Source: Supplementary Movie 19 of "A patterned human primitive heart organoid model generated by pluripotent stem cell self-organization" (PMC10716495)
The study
The authors grow three-dimensional heart organoids from human pluripotent stem cells, compare culture media meant to mimic conditions in the womb, and use the organoids to test ondansetron, an anti-nausea drug (5-HT3 receptor antagonist) prescribed in pregnancy.

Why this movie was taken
It belongs to a set of four (Movies 17-20) showing day 30 organoids left untreated or given 1, 10 or 100 µM ondansetron. This one received 10 µM, in the medium regime called EMM2/1. The caption and methods give exposure as day 9 to day 20; the main text says day 9 to day 30. The cells are presumably the human iPSC line L1, the paper's default. One live organoid is filmed in a single brightfield panel at 20X; there is no fluorescent marker, so grey levels show only transmitted light. The frame interval, total duration and scale are not given, and no clock or scale bar is visible in the first and last frames.

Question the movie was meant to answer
What do the movement, if any, and the overall form of a heart organoid look like after exposure to this dose of ondansetron?

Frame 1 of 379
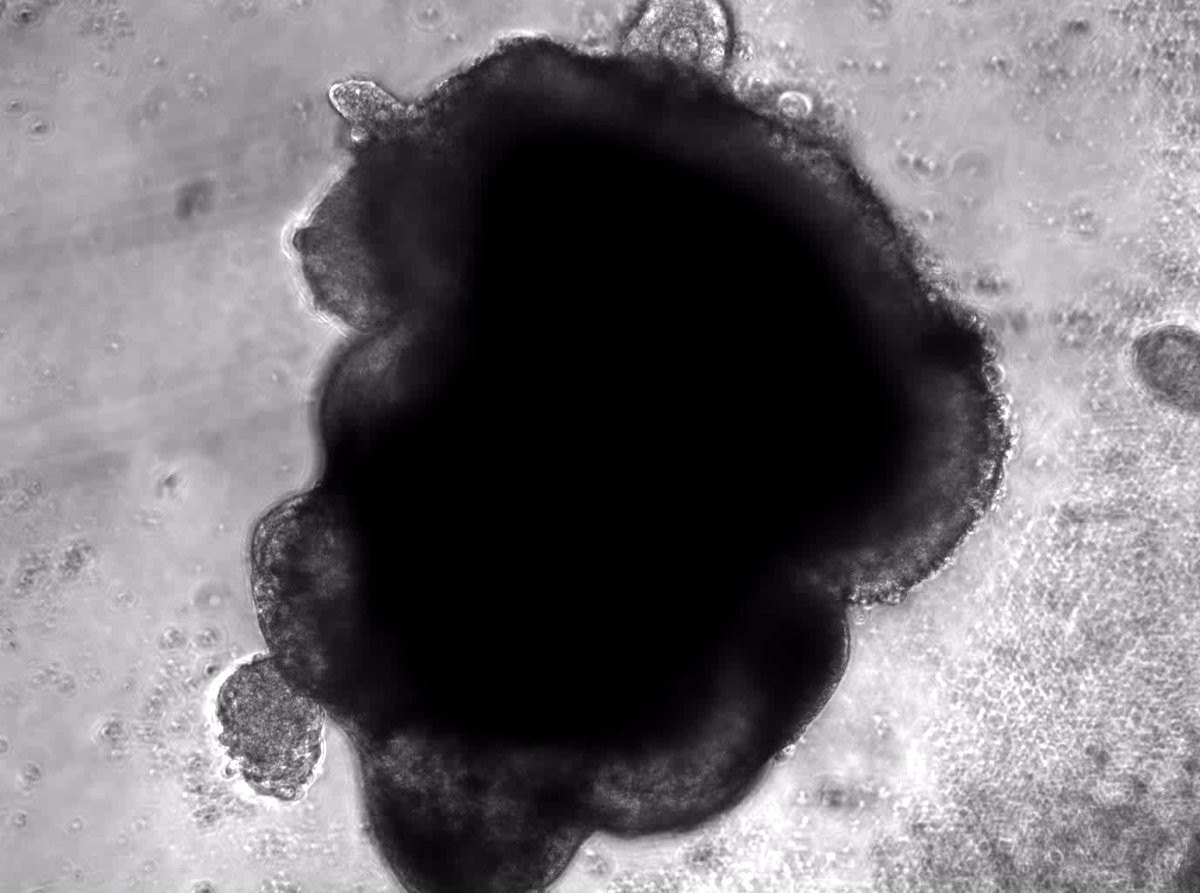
This organoid is a self-assembled ball of human heart tissue, expected at day 30 to contain cardiomyocytes together with supporting lineages such as epicardial, endothelial and stromal cells, often around internal cavities. In such tissue, spontaneously depolarising cardiomyocytes trigger their neighbours through gap junctions. Each action potential admits calcium, releases more from the sarcoplasmic reticulum and drives sarcomere shortening, so coupled regions twitch together and pull on tissue that does not contract itself. Ondansetron blocks 5-HT3 receptors and, in other work, also the hERG potassium channel that helps repolarise cardiomyocytes. Exposure during organoid development could therefore alter both how the tissue formed and how it beats; the movie tests this at 10 µM.

The organoid is intact and has grown unevenly: its centre is too thick to transmit light, while thinner rounded lobes bulge from the periphery. Several lobes have smooth, continuous borders, suggesting a cohesive surface layer, perhaps epicardial or other epithelial-like cells, although brightfield cannot identify them. A granular, compact cluster sits against one lobe, probably a bud or loosely attached aggregate, and small rounded bodies nearby may be shed cells. Any chambers are hidden in the opaque core. One frame cannot reveal beating, and this form cannot be attributed to the drug without the untreated organoid.

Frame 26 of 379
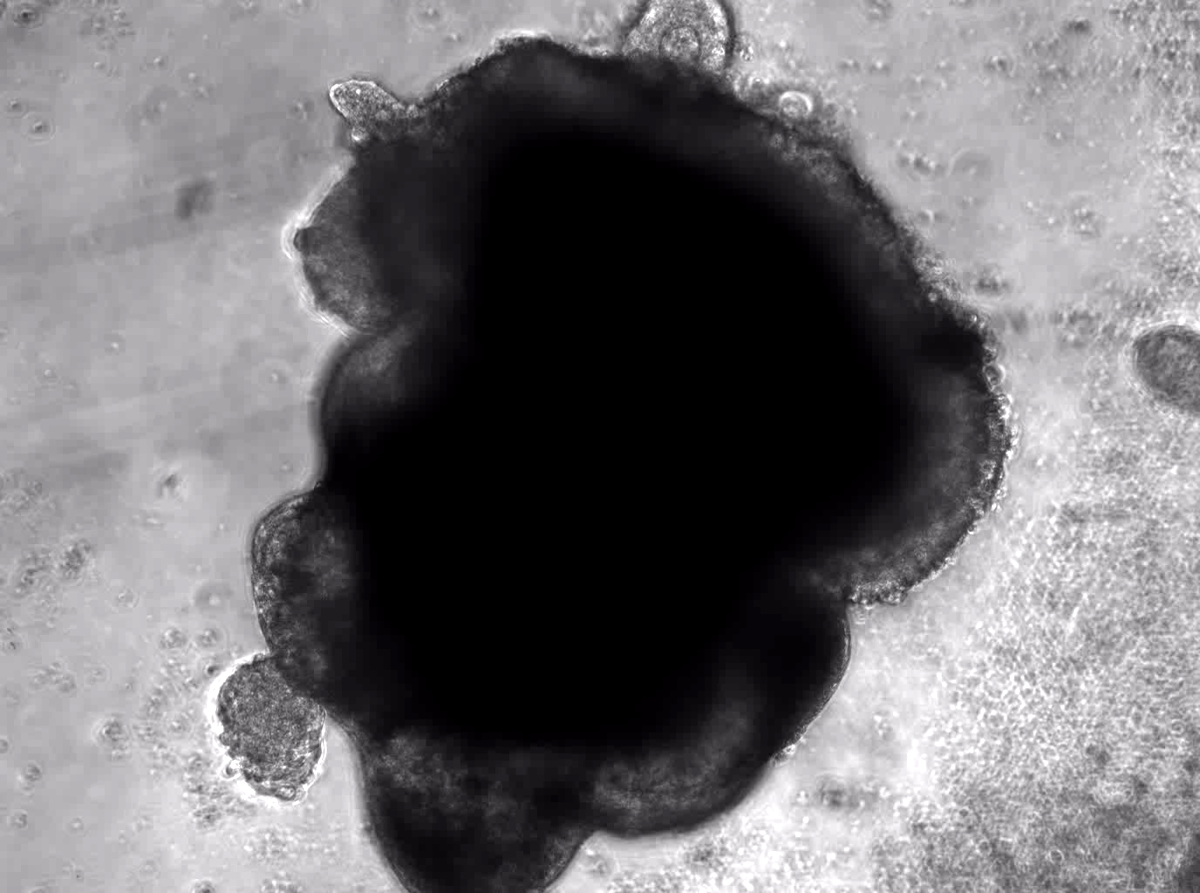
The organoid probably beats once in this interval and then rests. At frame 5 the granular cluster streaks and the lowest lobes swing away from the cluster side. By frame 7 the cluster has dipped by about 1% of the organoid's width, while the beaded rim on the far side has risen and been drawn toward the cluster side. About half of this displacement remains at frame 13 and a tenth at frames 17 to 18; from frame 20 to frame 26 the tissue holds still in its starting shape, with no net growth, rounding or detachment.

A sudden shift followed by a slower return fits a twitch: coupled cardiomyocytes in or beneath the core shorten after calcium release, tug the periphery along, and let it recoil as calcium is cleared. Free debris does not share the movement, which argues against a nudge of the dish or stage drift. A single occurrence cannot establish a rhythm. If the tissue is beating spontaneously, the same regions should move again in the same directions.

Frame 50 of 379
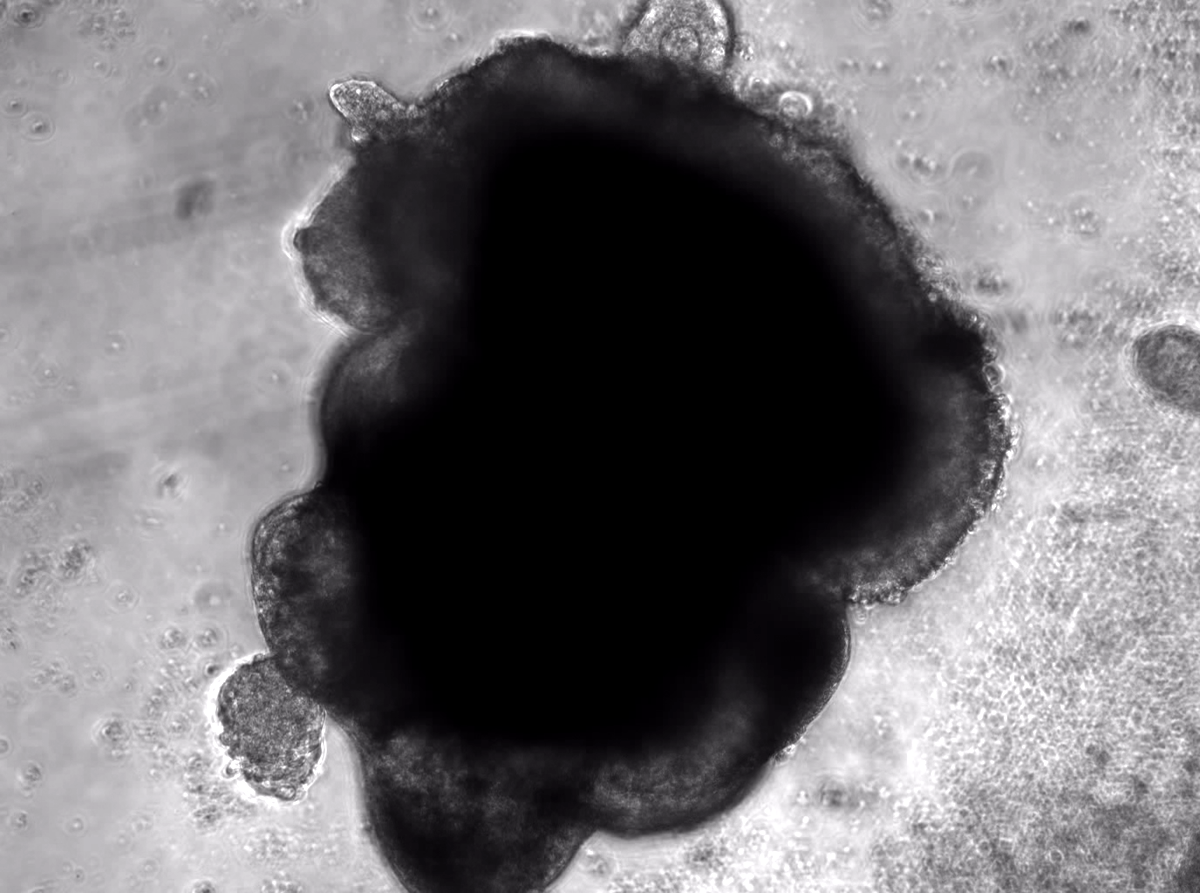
The organoid beats a second time, with the same movement as before, so spontaneous contraction is now the best explanation. It rests through frame 30. At frame 31 the granular cluster and the tissue of the lowest lobes streak as they start to move, and by frames 33 to 35 the cluster has dipped by about 1% of the organoid's width while the broad, bead-edged lobe opposite rises and is drawn toward the cluster side. Half of the displacement remains at frame 39 and a tenth at frames 42 to 43; the tissue is settled again by about frame 47.

Both sides of the organoid move in the same beat, which fits coupled cardiomyocytes shortening together and carrying the surface layer passively. The gap from the first beat is 26 frames, but one interval does not make a rhythm. Neither the size of this movement nor its timing can be assigned to ondansetron here, because cardiomyocyte content, stiff non-contractile tissue and the opaque core all limit what reaches the edge.

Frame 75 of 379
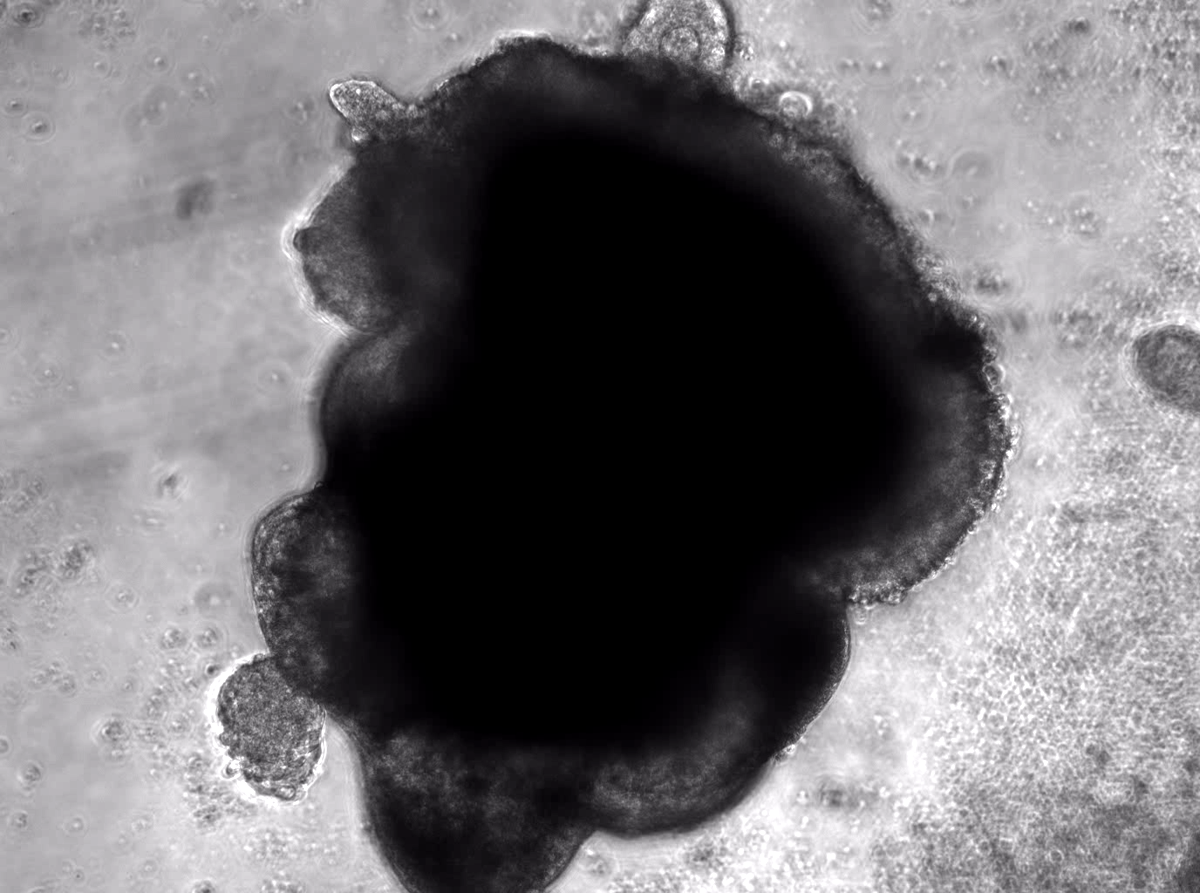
The organoid beats a third time. The tissue is at rest through frame 56; at frame 57 the granular cluster streaks, and by frame 58 it has dipped to its full extent with its neighbouring lobe, while the beaded rim and dark patch of the broad lobe opposite rise and are drawn toward the cluster side. Debris in the surrounding medium stays put, which again argues against stage drift. About 60% of the displacement remains at frame 63 and little more than a tenth at frame 67; the tissue is settled by about frame 71 and then stays still.

The cluster side dips as the rim side rises, so the organoid rocks when coupled cardiomyocytes shorten within or beneath the opaque core, and peripheral cells are carried passively. Elastic recoil, as calcium is cleared and the sarcomeres relax, would restore the shape. The gaps between the three beats are about 26 frames each, an early hint of pacing. The amplitude cannot be attributed to ondansetron without the untreated organoid.

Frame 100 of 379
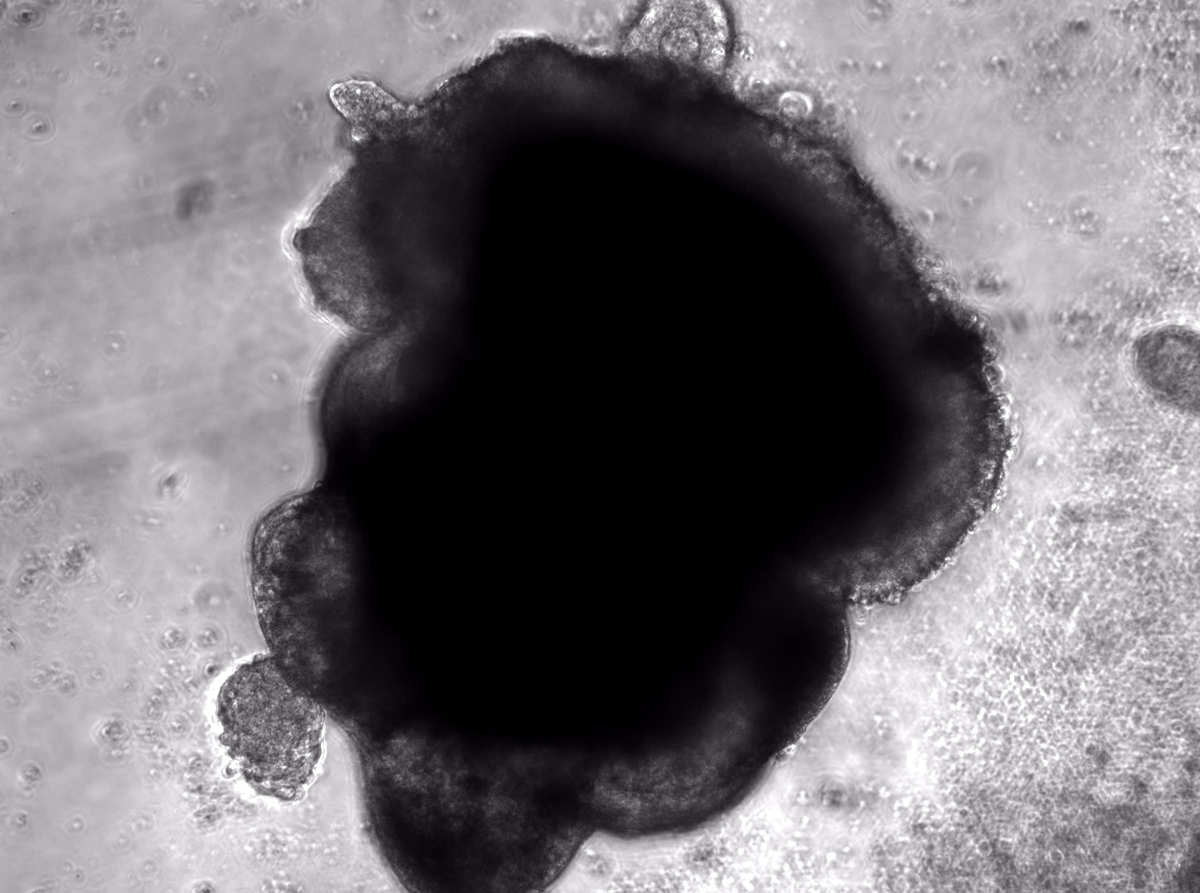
The organoid contracts a fourth time, again about 26 frames after the last. At frame 83 the granular cluster blurs as it dips, and the lobe it is attached to shifts downward and slightly outward with it. On the opposite side, the beaded rim rises and draws in a little. The tissue is near full displacement at frame 84, and most of the shift still remains at frame 87; about 40% is left at frame 90, and it is nearly settled by frames 94 to 96, while nearby debris stays put. The cluster is sharp again at frame 84 while still fully displaced, so its blurring reflects fast movement during the exposure, as expected while cardiomyocytes shorten together.

One beat in each interval so far, all about 26 frames apart, hints at a pacemaker-like rhythm: a fast upstroke, a recovery of roughly ten frames, then a rest of similar length. With no frame interval given, this spacing cannot be converted to a beat rate or linked to ondansetron.

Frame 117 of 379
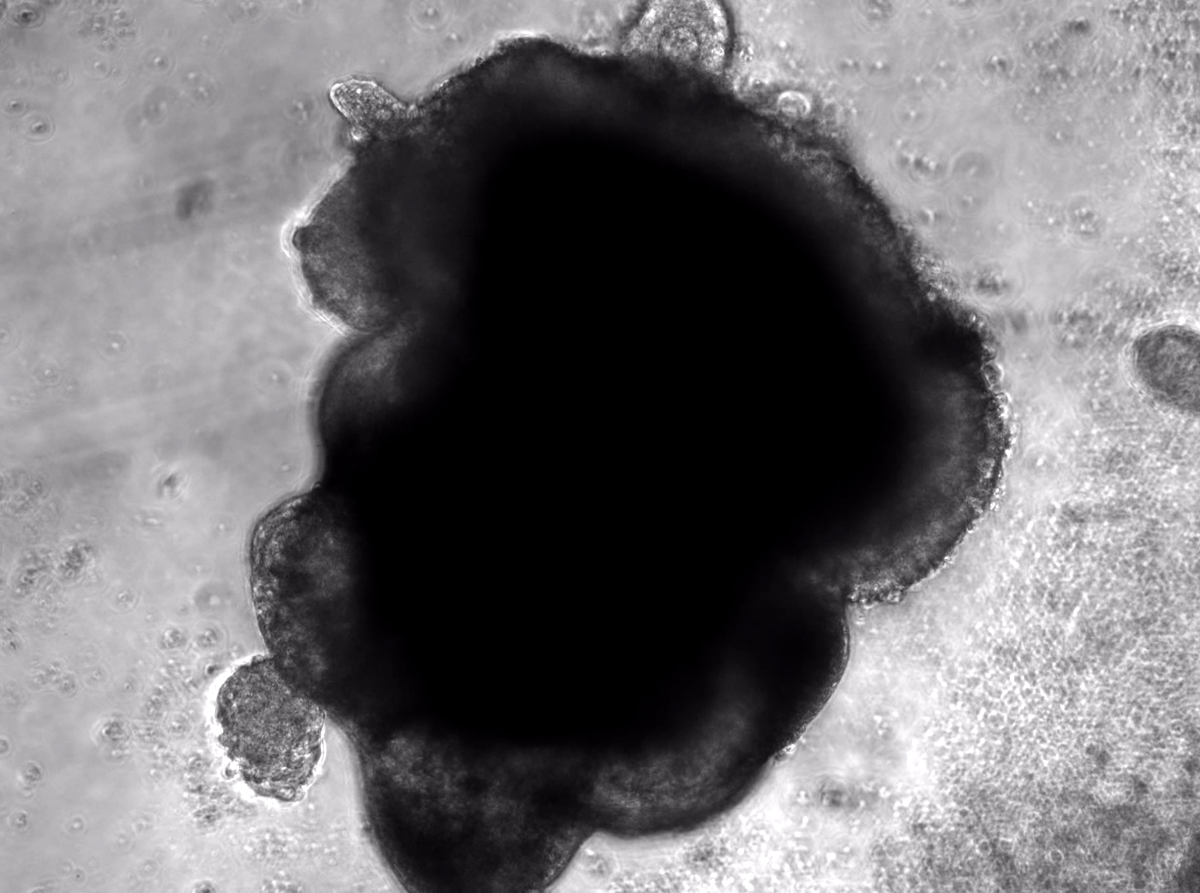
The organoid beats a fifth time, about 25 frames after the beat near frame 83. The near-even spacing of all five beats makes a regular pacemaker rhythm likely, probably set by spontaneously depolarising cardiomyocytes in or beneath the opaque core.

The tissue is at rest through frame 107. By frame 109 the lobe beside the granular cluster has shifted down and outward, the cluster has slid down alongside it, and the beaded rim opposite has risen and drawn in slightly. These regions repeat their earlier directions, as expected if one contractile mass pulls through the same attachments each time. The shift appears within about three frames, whereas recovery is slower: about half of it remains at frame 115 and 10 to 25% at frame 117. A fast pull and slower return fit rapid calcium release followed by gradual calcium clearance and elastic recoil, although calcium is not measured here.

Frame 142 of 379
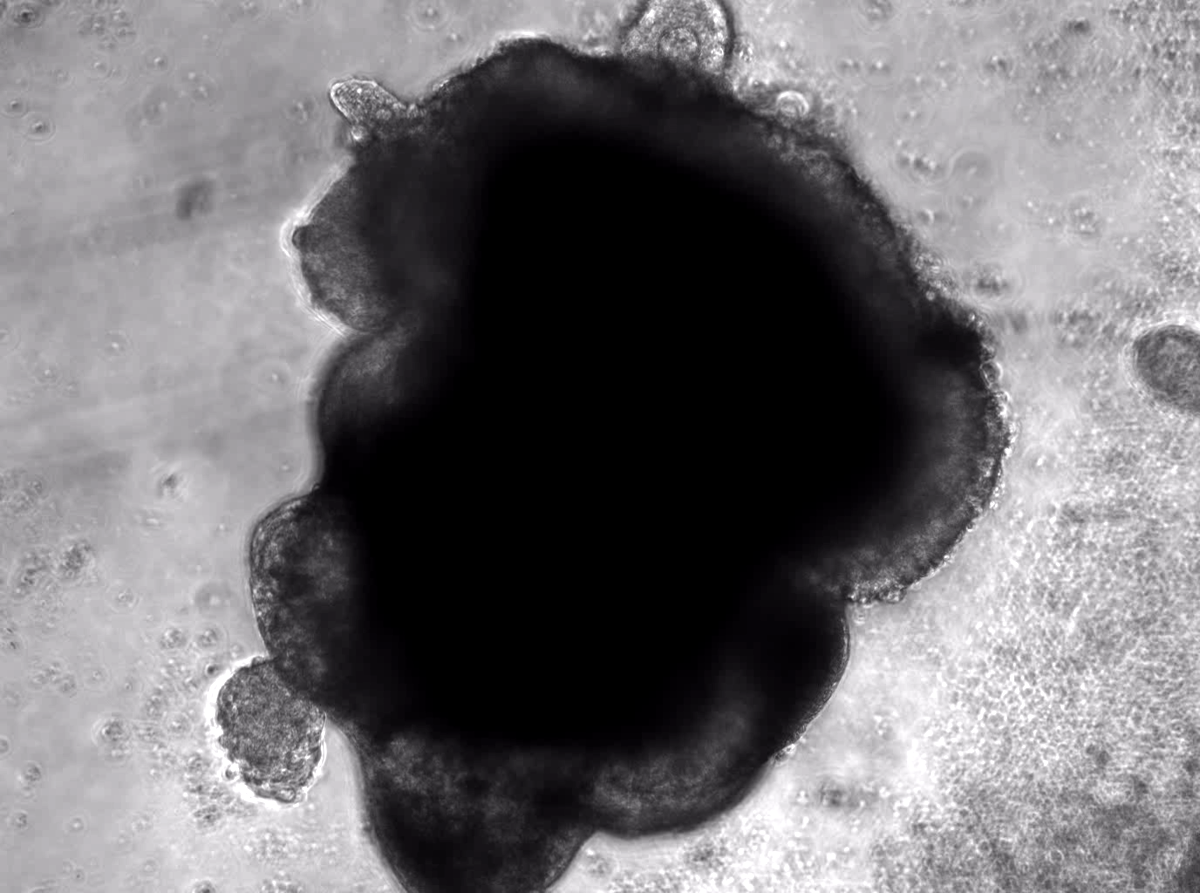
The organoid beats a sixth time, when the rhythm predicted it. It finishes relaxing from the last beat by about frame 121 and rests through frame 132. At frame 133 the cluster streaks, and by frame 134 it has dipped along with the lobe beside it. Roughly 80% of the displacement remains at frame 138 and about a third at frame 142, so relaxation is still under way as the interval ends. The last four beats began near frames 57, 83, 108 and 133, so the spacing is steady to within a frame or so, as expected if one dominant group of cardiomyocytes paces the tissue.

The same resting shape before each beat suggests full relaxation between beats, at least at the visible edge. In other work, hERG block can delay repolarisation and provoke irregular beats; no missed or extra beat is evident here. That does not exclude such an effect: action potentials are not measured, and if exposure ended at day 20, little drug may remain at day 30.

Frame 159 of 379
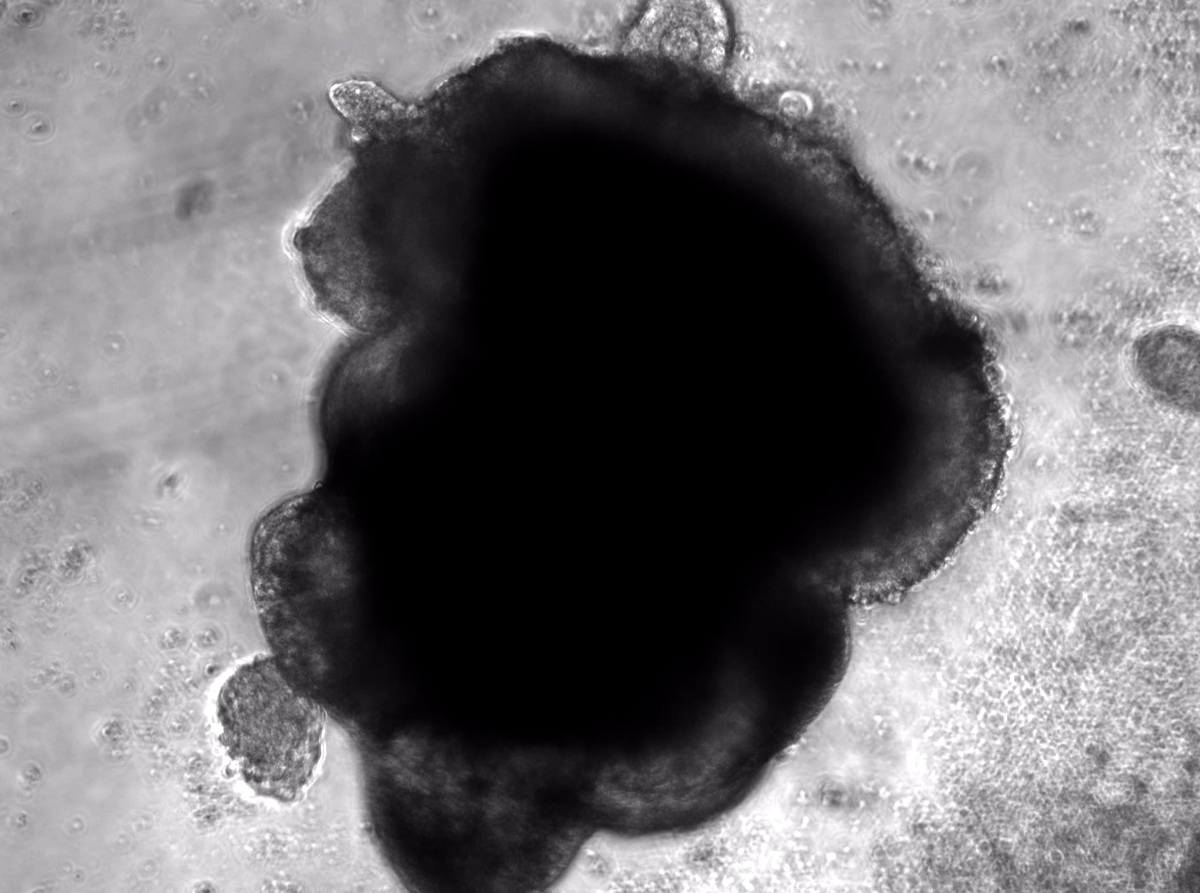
The organoid finishes relaxing, rests, and begins its seventh beat at frame 159, 26 frames after the last one, so the rhythm has held again. Its lobes and granular cluster are settled by about frame 148 and stay in place through frame 158. At frame 159 the cluster has lost its sharp texture and the tissue of the lowest lobes looks streaked, as expected if both are moving during the exposure.

This frame catches the very start of the upstroke, when sarcomeres begin to shorten together after calcium release. The lowest lobes have begun to swing away from the cluster side and the cluster has just started to dip, while the beaded rim has not yet left its resting position and free debris stays still. The contraction therefore shows first in the lower part of the organoid. That part may lie nearest the cardiomyocytes that shorten first, or may simply be freer to move. The quiet gap before it fits slow pacemaker depolarisation between beats.

